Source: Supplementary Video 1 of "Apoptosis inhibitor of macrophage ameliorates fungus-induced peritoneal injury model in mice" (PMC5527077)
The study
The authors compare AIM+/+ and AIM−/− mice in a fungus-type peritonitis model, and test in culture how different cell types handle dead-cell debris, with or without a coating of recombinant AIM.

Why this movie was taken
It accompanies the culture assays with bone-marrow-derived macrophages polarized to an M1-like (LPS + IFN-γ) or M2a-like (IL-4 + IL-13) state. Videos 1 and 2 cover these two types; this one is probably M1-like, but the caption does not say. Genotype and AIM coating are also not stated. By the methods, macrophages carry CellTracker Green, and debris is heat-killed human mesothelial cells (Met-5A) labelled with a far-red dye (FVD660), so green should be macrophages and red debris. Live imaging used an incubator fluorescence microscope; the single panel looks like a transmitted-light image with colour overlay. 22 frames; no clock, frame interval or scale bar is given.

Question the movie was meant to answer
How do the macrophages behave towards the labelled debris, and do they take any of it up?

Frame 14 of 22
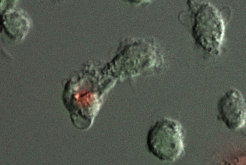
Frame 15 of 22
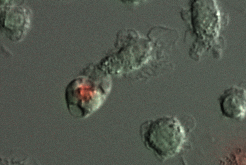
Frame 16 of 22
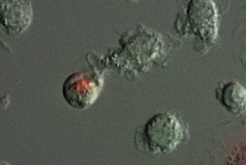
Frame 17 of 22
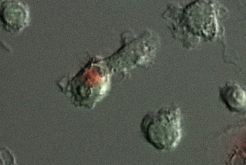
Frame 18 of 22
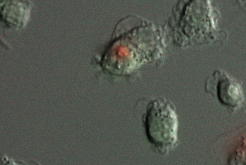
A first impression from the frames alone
Vacuole-rich cytoplasm seems to pour from the central macrophage onto its neighbour within one frame interval. At frame 16 the central macrophage is broad, with a dark vacuole-rich tip, and the neighbour is smooth. At frame 17 the central cell is a thin, paler column with few dark vacuoles, while the neighbour is larger, granular, vacuolated and ruffled at its far edge. Loss of area and texture on one side and gain on the other, at the same time, suggest transfer of the eater's body over the target, which would be a late stage of engulfment. The neighbour re-spreading while the central cell contracts independently could look the same. This is the sharpest change of state in the movie and decides whether the neighbour recovered or was covered.

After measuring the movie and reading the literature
Macrophage shifts its body onto prey, swallows it
In one event, about half of the green dye on a macrophage's side moves within one frame step onto a neighbouring debris-bearing cell, which one frame later lies where the macrophage was: most likely the end of an ordinary engulfment.

The missing tests come first. Whose organelles surround the cargo would need a dye in the eater alone, two macrophage colours or optical sections; this film has one green dye in both cells and no clock. What follows rests on one event.

The change of state is real. From frame 16 to 17 the central cell loses 23-29% of its outlined area and the neighbour gains 10-16%, depending on how they are divided. After removing transmitted-light shading from the green channel, the central side falls from 7656 to 4125 and the neighbour side rises from 10536 to 14549, with the pair total unchanged. Across one dish-fixed line the central share drops by 0.201; the other fifteen steps are at most 0.072.

Three results temper this. The size depends on the shading factor, from -30% to -56%, though not the sign. A lone reference cell shows up to 65% change across a fixed line when it shifts; recentred, it still moves up to 0.134 of its green between halves. And video 2 shows wrapping and drawing-up twice by eye but gradual green changes, not a sudden step.

The next frame suggests which cell is the eater. The cargo jumps 38 px and 71-80% of the merged mass then lies where the central cell was, only 4-12% where the neighbour was. A sheath joined to the central cell was already around the cargo at frame 14. The simplest reading, about 80% likely for this event, is that the central macrophage completes its wrap and draws the meal to its seat. That the moving green is the eater's cytoplasm, and that a closed phagosome forms, is inferred.

The vacuole claim fails as evidence: spot density in the central cell hardly changes, and the neighbour had as many spots, and a large vacuole, before.

The authors caption the film as M1-like macrophages engulfing debris; their text, Figures 6 and 7 and Supplementary Figures 6 and 7 give percentages and fixed images, not stages. Envelopment and drawing-in are described in flies, and a body that advances and returns on microneedles. What is left as new is one number from one event.

One side issue is worth a check: the cargo cell is as green as a reference macrophage before the merge, unlike red-only debris, so it may be a debris-laden macrophage eaten by another, a known process. Dye carry-over is not excluded.

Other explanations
1. The neighbour re-spreads while the central cell contracts independently (about 10%). For: the neighbour has green of its own and ruffles at its far edge at frame 17; lone cells also redistribute green. Against: opposite changes with a conserved pair total, and the mass ends in the central cell's seat.
2. The neighbour recovers and engulfs the central cell (about 3%). For: the neighbour side is larger and brighter at frame 17. Against: from frame 18 its old footprint is only 6-17% occupied, the central one 91-95%.
3. Cell fusion or a dye leak through a bridge (about 4%). For: one merged mass, green conserved at first. Against: a sheath around the cargo at frame 14. Not excluded.
4. Focus, shading or splitting artefact (about 3%). For: the size varies with the shading factor. Against: the sign holds for all four factors, two masks and shifted lines, and sharpness is stable.

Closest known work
Nearest: PMC7262594 (opened). Drosophila macrophages envelop corpses with a lamellipod, or stay put and draw material back with filopods. Same: envelopment and drawing-in of a dead target. Differs: embryo, actin reporter. Left as new here: only a number, from 1 event, for how much of the eater's dye shifts in one step.
PMC13117700 (opened): on coated microneedles the cell centre and trailing edge move forward with membrane extension, and movement reverses at retraction. Same: body advances, then returns. Differs: needle, not a cell.
PMC8585483 (opened): constriction, with myosin-II acting in late cup closure. Same: late contractile step. Differs: beads, subcellular forces.
PMC6571464 (opened): cannibalistic efferocytosis in bone-marrow-derived macrophages; beads pass from a dead macrophage to its consumer. Same: possible macrophage-on-macrophage meal. Differs: frames hours apart, no shape dynamics.
PMC6396166 (abstract only): bone-marrow-derived macrophages engulf heat-killed thymocytes.

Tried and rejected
Uncorrected G-B green was rejected: shading leaks in with slope 1.15. Spot counts were rejected as proof of vacuole transfer. Neck splitting misplaced the cut at frames 10-12, so a single dish-fixed line was used. A dish-fixed line through the reference cell gave changes of up to 65% and fails as a null because that cell shifts; recentring was used instead. Fixed boxes in video 2 could not separate migration from flow, and its red peak could not be followed among overlapping bodies. The fall of the pair's green from 17431 at frame 18 to 12654 at frame 22 goes against simple conservation after the merge; it was left uninterpreted because a touching third cell was cut off by hand.

